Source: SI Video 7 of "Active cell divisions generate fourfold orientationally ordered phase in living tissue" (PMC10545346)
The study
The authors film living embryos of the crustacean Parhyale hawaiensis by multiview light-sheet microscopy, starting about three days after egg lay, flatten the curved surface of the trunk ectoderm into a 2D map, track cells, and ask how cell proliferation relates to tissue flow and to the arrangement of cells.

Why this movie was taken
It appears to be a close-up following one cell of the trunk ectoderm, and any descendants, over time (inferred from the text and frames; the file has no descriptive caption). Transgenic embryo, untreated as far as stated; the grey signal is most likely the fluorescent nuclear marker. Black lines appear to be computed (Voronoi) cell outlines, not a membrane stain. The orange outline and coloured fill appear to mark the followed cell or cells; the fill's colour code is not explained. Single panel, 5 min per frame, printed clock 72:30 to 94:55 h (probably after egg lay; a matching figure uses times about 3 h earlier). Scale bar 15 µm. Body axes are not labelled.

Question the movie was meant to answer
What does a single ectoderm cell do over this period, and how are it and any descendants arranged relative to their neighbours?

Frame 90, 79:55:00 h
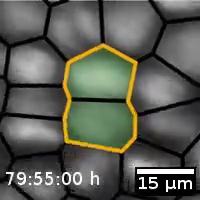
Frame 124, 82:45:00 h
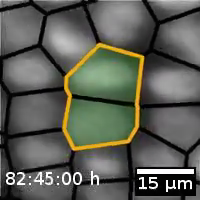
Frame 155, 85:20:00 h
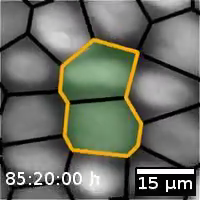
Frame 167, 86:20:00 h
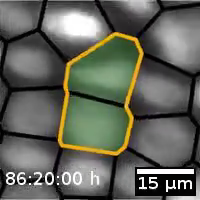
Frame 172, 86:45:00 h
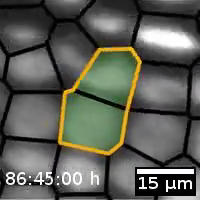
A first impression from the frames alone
Nuclei differ by row for about ten hours: head-side sisters bright and flattened, tail-side sisters dim and even. Seen: after the first division the upper sister keeps a brighter nucleus, drawn out along the row, while the lower stays dim and diffuse (77:35, 79:30, 82:45, 85:20, 87:50). Both flank pairs show the same order in many of these frames, and the next row's upper cells are bright again around 84:00-86:35. The notes treat the clone's contrast mainly as pre-mitotic condensation, but it begins near birth and is shared by neighbours, so condensation cannot explain it. Known: the two daughter rows later give the ab and cd rows. Inference: the rows may already differ in nuclear volume, height in the sheet, chromatin state or marker level before the second division. A bright tail-side cell in the row above weakens a strict parasegment-repeating pattern. Brightness does not predict order: on one flank the dim lower cell divides first.

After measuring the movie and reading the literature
Sister nuclei differ by row after division
In one crustacean embryo, when the cells of one body-segment row divided, the head-side daughter nucleus imaged brighter than its tail-side sister in 23 of 25 measured columns, for hours before the next division; why is not known.

What was not tested comes first: nuclear depth, 3D volume, 3D integrated signal, a second marker and a second embryo. The movies are surface projections and the measured ones appear to be one embryo, so the cause is open.

Each row of cells in the Parhyale trunk founds a parasegment and divides along the body axis into an anterior ab row and a posterior cd row, before dividing again. The reader saw that the sisters look different between these divisions. They do.

In the followed clone the anterior nucleus is brighter in 127 of 127 measured frames from 62 to 188, more drawn out along the row, and smaller in area. In the first frames after division (54-61) there is no brightness lead (3 of 8), although the anterior nucleus is already the smaller and more elongated one.

Across the same parasegment row in SI Video 6 the anterior sister is brighter in 23 of 25 column tracks, some of which probably re-sample edge columns. The exceptions are at the midline and in one short late track. The contrast is positive in 20 of 21 columns from the first paired frames and stays flat.

Beyond that row the evidence is thinner. Two strips of the untinted SI Video 3 show bright and dim rows alternating, with bright rows narrower in 25 of 30 strip-frames. A neighbour-correlation test over the whole trunk region found row coherence but no steady alternation: the head-tail correlation was negative only at frame 85. I therefore do not claim a trunk-wide stripe.

Pre-mitotic condensation is unlikely, since the contrast comes early and does not grow; a few right-flank lower sisters also divide before their upper sisters (seen in one frame only). 

Whether the nuclei differ in shape, position or label is unsettled. The clone favours geometry. Against it, SI Video 6 shows no difference in aspect until late, the upper cell's summed signal is higher in 20 of 25 columns, bright rows hold more summed signal in 20 of 30 strip-frames, the clone's sums drift and reverse, and brighter nuclei are not smaller overall in Video 3. Tilt, height, compaction and label amount all remain possible.

Fig. 3 of the source names the rows and plots their division timing; I found no nuclear comparison in the text searched. Figs 1, 2, 4, 5 and the SI figure pages were not viewed. The nearest paper opened, PMC5929908, defines the same rows and their engrailed-linked boundary. A tie to row fate is inference only.

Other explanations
1. Tilt or height in the sheet, or distance from the extracted surface. For: dim nuclei are broader and more even, as blur would make them; one extracted surface with onion layers is used. Against: simple off-centre cutting should make a nucleus smaller and dimmer, but the clone's brighter nucleus is the smaller one. Needs raw stacks; not run. About 30%.

2. Different label amount (transgene expression, inheritance). For: upper summed signal higher in 20 of 25 columns in Video 6 and bright-row integral higher in 20 of 30 strip-frames in Video 3. Against: clone sums drift and reverse by frames 131-188; no brightness lead in its first frames. About 30%.

3. Pre-mitotic condensation or ab cell-cycle lead. Against: contrast appears early and stays flat (20 of 21 columns positive in the first 5 frames); in SI Video 6 frame 230 some right-flank lower sisters have divided while the upper have not (seen in one frame, not counted). About 5%.

4. Gradient, tint or contrast stretch. Against: sisters share frame and tint, and rows alternate in two untinted strips. For: the whole-region test did not show alternation. About 5%.

5. Cell size. Against: clone cell areas are close and the Video 6 area ratio changes sign between time windows. Low.

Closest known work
PMC5929908 (eLife 2018; opened in passages) is the nearest: Parhyale H2B-mRFPruby light-sheet imaging, anterior ab and posterior cd daughters, and a clonal boundary linked to engrailed. Same rows; the returned passages mention no brightness or shape difference between them.

PMC10545346 (source; opened): same cells and division waves; no nuclear comparison found.

PMC3572164 (search opening only): asymmetric RNA inheritance in early Parhyale blastomeres; different stage and molecule.

Left as new: the measured sister contrast in 23 of 25 columns of one parasegment row. Classic lineage papers (Dohle, Scholtz, Browne) were not read, so an earlier remark cannot be excluded.

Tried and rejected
Whole-region neighbour correlation in Video 3: the first scale was poor; the finer scale found row coherence (DV lag-1 0.10-0.43) but A-P lag-1 was negative only at frame 85. The region mixes parasegments at one-, two- and four-row stages, but the result still counts against trunk-wide alternation. Registering Videos 5 and 6 onto Video 3 failed (a check was a script error). Tinted against untinted rows in Video 6 are not comparable; untinted-only, the row below was brighter than the row above in 73-93% of cases, which a gradient could also give. My earlier claims that the sisters are indistinguishable at birth and that summed signal is equal were dropped after rechecking checks.

